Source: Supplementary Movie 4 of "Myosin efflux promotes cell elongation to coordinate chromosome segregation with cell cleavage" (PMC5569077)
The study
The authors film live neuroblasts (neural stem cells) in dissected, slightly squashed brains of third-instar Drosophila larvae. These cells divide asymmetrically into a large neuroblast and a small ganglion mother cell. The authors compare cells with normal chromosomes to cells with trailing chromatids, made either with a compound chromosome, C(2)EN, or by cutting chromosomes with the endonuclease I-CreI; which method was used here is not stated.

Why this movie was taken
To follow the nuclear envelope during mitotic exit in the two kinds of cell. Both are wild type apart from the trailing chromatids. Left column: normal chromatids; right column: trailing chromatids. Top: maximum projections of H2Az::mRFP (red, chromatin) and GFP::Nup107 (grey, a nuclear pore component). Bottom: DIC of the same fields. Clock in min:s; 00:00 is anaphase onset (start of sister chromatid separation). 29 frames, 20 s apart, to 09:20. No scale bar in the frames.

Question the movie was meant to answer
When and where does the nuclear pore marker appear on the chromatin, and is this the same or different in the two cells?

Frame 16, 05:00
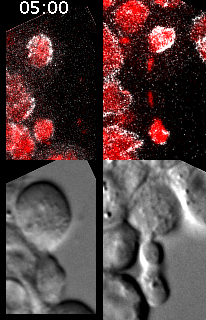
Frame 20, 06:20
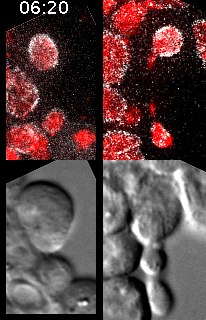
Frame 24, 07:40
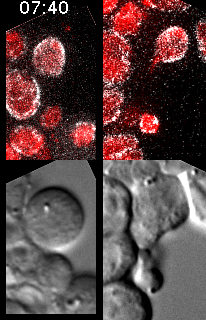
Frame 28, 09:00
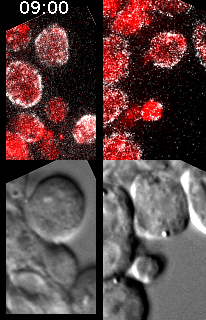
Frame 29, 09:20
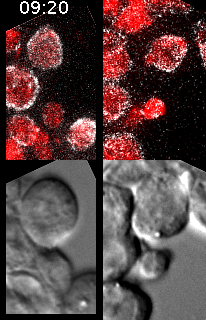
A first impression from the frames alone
Tail, neuroblast tip and daughter neck recoil almost together late on, as if a shared tether were released. Seen: at 08:20-08:40 the daughter still has a point toward the neuroblast, the neuroblast is tapered, and its chromatin tail projects. By 09:00-09:20 the daughter is rounder and displaced toward neighbouring cells, DIC shows a gap with no visible neck, the neuroblast end is blunt and the tail is a nub, then a corner. Inference: the tail may have been held by the intercellular bridge or residual midzone microtubules, so final return could depend on mechanical release as well as a permissive envelope. A thin bridge outside the DIC plane, or gradual cortical relaxation, could give the same picture.

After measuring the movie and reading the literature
Elongated daughters round up gradually; no snap seen
In the one filmed fly stem cell with trailing chromosome arms, the last chromosome tail and the stretched daughters shorten over about four minutes, the daughters drawing closer as they round up, with no sign of a shared tether snapping.

No bridge, membrane or myosin marker is present in this movie and nothing was cut, so a broken tether cannot be tested directly. What can be tested is whether tail, tip and daughter jump together. In the one cell filmed they do not.

When chromosome arms trail through the cleavage site of a fly neuroblast, both daughters stretch, clear the arms, then round up. The end states described are real: at 08:20-08:40 the small daughter is pointed and the neuroblast tapered; by 09:00-09:20 both are blunter, the neck is gone from DIC and the tail is a nub.

The timing and direction differ from the claim. Tail length falls almost linearly from 05:40, with 60% lost by 08:20 and 0.3 px lost as the neck vanishes. Over the last three intervals the tail tip moves only 1-2 px; the nucleus grows and moves to meet it. The daughter has been moving since about 06:20 and towards the neuroblast, nuclei closing from 100 to 57 px.

Only the neck in DIC changes abruptly, and neuroblast shape changes somewhat more than usual then. This is the best evidence for a late release. DIC is one plane; the daughter loses sharpness at the same moment and the gap is not empty. Thinning or cutting of the neck is therefore not excluded.

Movie 1 has a myosin-marked midbody. Its one trailing-chromatid cell also rounds, and the daughter halves its distance from the midbody, with the midbody spot present throughout. There the daughter's tail and position do change together, but gradually; and a myosin spot does not prove a taut bridge. In Movie 5 one stretched daughter with normal chromatids shortens too. The pebble mutant in Movie 3 does not elongate.

The paper supplies the ordinary explanation: when envelope reassembly finishes, myosin leaves the cortex and the daughters round up; slow return of the arm goes with long elongation. Figure 5a marks completion in this cell at 9:20; Figures 1, 2 and 7 show or draw rounded daughters with a midbody between them. That myosin leaves here at that time is inferred, and the approach begins about three minutes before the marked completion, so that event alone does not start it. The authors did not study abscission.

Verdict: end states confirmed, joint recoil not seen (0 of 1 cell), tether release unsupported. What is new is a tail curve for one cell. A midbody and membrane marker in full stacks, with bridge cutting, would decide the rest.

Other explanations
(a) Release of a shared tether (bridge or midzone microtubules) drives tail, tip and neck recoil. Needs: a common step in all three at 27->28, and tip movement. Run, and against: tail -0.3 px, tip (-1,-1) px, GMC -3 px like its average. For: the neck goes from DIC in one interval. About 4%.
(b) The neck thins or is cut at 08:40-09:00 as a separate late event. No marker; cannot be tested. About 10%; would not explain the tail.
(c) Focus change or GMC rotation hides the neck in single-plane DIC. For: sharpness falls 158 -> 47 in a box following the GMC, sideways shift. Against: rounding alone could lower it. Likely contributor under any reading, about 50%.
(d) An elastic or contracting bridge pulls the daughters together. Same direction as seen; not separable from rounding here, about 6%.

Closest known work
Nearest: PMC5569077 (source, opened). Same: rounding after NER completion and tail return tied to length of elongation. Left as new: only a tail-length curve for one cell, which adds detail and no principle.
PMC9730121 (opened, passages): review; in HeLa, daughters approach, bridge tension drops, abscission follows 10-15 min later. Same direction; differs in cell, time scale and lack of trailing arms.
PMC10238489 (opened, passages): same laboratory, Pebble isoforms, polar myosin; no tether release in passages read.
PMC7886193 (opened, passages): DNA tether between an I-CreI acentric and its own centric partner; a different tether, in anaphase.
Kotadia et al. 2012, J Cell Biol: cited in a check, not opened; searches did not return it.

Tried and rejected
Step against line for tail and daughter position: line wins. The tail measure does detect a change: 3 -> 17 px when the detached tail joined the nucleus at frame 17.
Failed and not used: the normal-cell nuclear distance (tracker locks onto neighbours after frame 17), so there is no matched control curve; Movie 1 Nb-tail reach (does not separate tail from neighbouring signal); Movie 5 tracking after frame 30 (jumps to a neighbour); an early GMC tracker that merged with a neighbour.
My first focus measure used a fixed box with the GMC moving through it; replaced by a box that follows the GMC.
Red channel is saturated in 8-11% of pixels, so outlines only. Fading of H2Az could shorten a faint tail; cut-offs of 50-110 grey levels gave similar values in most frames.

